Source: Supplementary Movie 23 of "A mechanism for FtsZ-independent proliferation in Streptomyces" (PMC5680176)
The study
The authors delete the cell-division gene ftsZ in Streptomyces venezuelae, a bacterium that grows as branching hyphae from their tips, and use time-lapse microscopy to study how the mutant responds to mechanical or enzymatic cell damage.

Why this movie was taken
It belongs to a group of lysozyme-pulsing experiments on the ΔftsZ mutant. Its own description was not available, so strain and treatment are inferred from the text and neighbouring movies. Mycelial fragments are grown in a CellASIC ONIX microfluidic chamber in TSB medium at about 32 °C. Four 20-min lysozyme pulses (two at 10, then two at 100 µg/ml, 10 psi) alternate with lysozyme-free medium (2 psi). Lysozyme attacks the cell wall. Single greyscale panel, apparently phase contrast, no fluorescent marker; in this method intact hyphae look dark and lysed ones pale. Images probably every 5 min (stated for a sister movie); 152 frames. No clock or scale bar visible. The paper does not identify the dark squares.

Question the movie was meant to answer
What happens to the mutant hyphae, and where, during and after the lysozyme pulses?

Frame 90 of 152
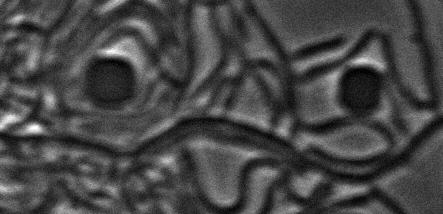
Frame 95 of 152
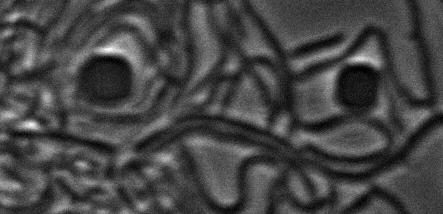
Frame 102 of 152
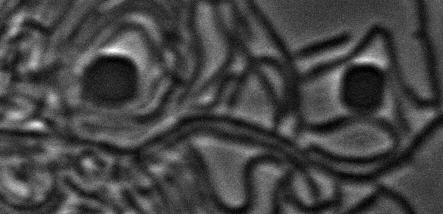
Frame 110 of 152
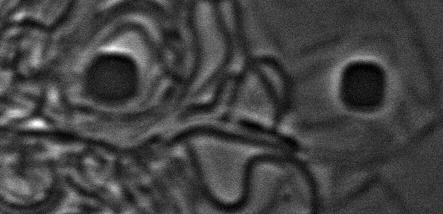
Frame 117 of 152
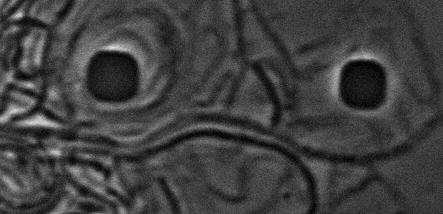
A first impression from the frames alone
Connected hyphal families drain as units, one frame apart, and the boundary lies at a cluster of branch bases. Seen: the far-right hypha and the trunk beyond the first arch empty at frame 108. The right central hypha and all its branches remain dense, then empty together at frame 109. The loss along the trunk stops at a sharp dense edge close to the base of that central hypha and close to the survivor's base. Inference: several barriers or resealing events lie in one small region where branches leave the trunk. All-or-none emptying suggests shared cytoplasm within each unit.

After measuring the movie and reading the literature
Connected bacterial threads empty group by group
In one event in a Streptomyces mutant that cannot make dividing walls, two groups of branches on one parent thread emptied about five minutes apart after enzyme damage, with a sharp dense edge in the parent thread between them that faded some 20 minutes later.

What could not be tested comes first: no fast imaging, no cutting, no membrane or wall marker, and one event in one movie. The cause of the pattern is therefore inferred.

A Streptomyces ΔftsZ mutant makes no cross-walls, so its mycelium should behave as one compartment. Under continuous lysozyme it usually does; in the 1 such movie I opened, Movie 16, the colony paled mainly at frame 124. Movie 23 used pulses, with a frame every 5 min.

The observation holds. Early frames show the right central hypha, its loop branch and the far-right hypha arising from one trunk. Between frames 107 and 108 four segments on the far side (far-right hypha, its branch, trunk, lower hypha) fall to 0.32-0.55 of their contrast. Four central segments stay at 0.87-0.94, then fall to 0.26-0.37 at frame 109. Arch and survivor stay dense. Pillar sharpness hardly changes. The steps are not perfectly clean: three far-side traces are already at 0.78-0.91 at 107, and the central branches dip slightly at 108, so leakage before the main step is possible.

A dense edge in the trunk separates the parts, about 0.7 µm from the central base and 2 µm from the survivor's. It is weakly visible at frames 104-106, where line overlap may contribute, and sharp at 109-111. At 112-114 its dense side fades, and the emptied trunk beyond darkens. That suits a temporary plug of retracted cytoplasm better than a wall, but the ghost shifts and focus changes by 117, so refilling is not claimed.

Shared cytoplasm within each unit is a fair inference for these two families. That branch bases act as barriers is only compatible: one edge, frequent bases, and the edge crosses the thick trunk. I ran no chance-placement test.

The full pattern was seen in 0 of 5 other movies, where I traced no pedigrees. Uneven timing of loss appears in Movies 25 and 22 by measurement and 24 by eye, but in 25 the loss is gradual, which counts against all-or-none emptying as a rule.

The source paper cites this movie among survivors bounded by a tip and a branch site, and Supplementary Fig. 5b shows this field before and after. In what I read it does not describe the order of emptying or the trunk edge. Cross-membranes in S. coelicolor remain an open rival. I judge this a new case of a known kind: piecewise lysis in a mutant described as a single compartment.

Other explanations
1. Continuous drainage sampled at 5 min, the central family leaking through a narrow neck. FOR: offset of a single frame; early partial loss in both families. AGAINST: central family 0.87-0.94 while the adjoining trunk is 0.32; the arch never follows by 110. It does not explain the arch edge. About 0.2.
2. Barrier present before damage (cross-membrane or rare wall). FOR: weak edge before emptying; cross-membranes reported in an S. coelicolor ftsZ mutant. AGAINST: source authors saw none in intact mutant hyphae; Movie 16 empties in one main step; the edge fades. Frames 104-106 may themselves follow a pulse, so 'before damage' is untested. About 0.13.
3. The dense piece is another hypha lying along the trunk. FOR: a younger hypha grew along it from frame 76 to 96. AGAINST: the edge is on the upper line, which follows the trunk. About 0.1.
4. Focus, drift or display artefact. AGAINST: steady pillar at 107-109, neighbours unchanged. About 0.02 for 107-110; more possible for 113-117, as sharpness rises at 117.

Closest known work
Nearest: PMC5680176 (opened, source). Same strain, same field, same general idea of lysis stopping at branch sites. What is left as new: two branch families on one trunk emptying in order in 1 event, and a temporary dense edge in the trunk.
PMC4909990 (passages opened): cross-membranes in S. coelicolor, 29% of FRAP cases impermeable; also present in its ftsZ mutant, about one per 7 µm. Differs: living hyphae, another species, no lysis.
PMC8748795 (passages opened): S. venezuelae sepX mutant without cross-walls shows frequent lysis; no ordered emptying in the passages read.
Abstract opening only: PMC4990651 (membrane subcompartments), PMC5519613 (fungal septal plugging).

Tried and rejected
- Focus or stage jump as cause of the order: pillar position and sharpness steady at 107-109.
- Whole-frame change and std drops: dominated by crowding and other changes in the main movie.
- First-pale pixel map: finds the visible one-step case (Movie 16: 25% of dark pixels at frame 124, at most 4.4% in any other listed frame), but 34% of its pixels never cross the threshold, so it under-counts. Movie 25: at most 6.7% per frame. Movie 22: 20% and 29% in frames 124-125. Main movie: 8%, 10%, 13% at 107-109, then 8% and 6% at 113-114 and more through 134, so most loss lies outside this event.
- Lower line and V traces rise at 109-117 (lower line) and 109-112 (V) as the picture around them changes; not used.
- Refilling of the emptied trunk: not claimed, since the ghost shifts and focus changes by 117.
- 'Barriers cluster at branch bases': dropped as a general claim; one edge, no chance-placement test.

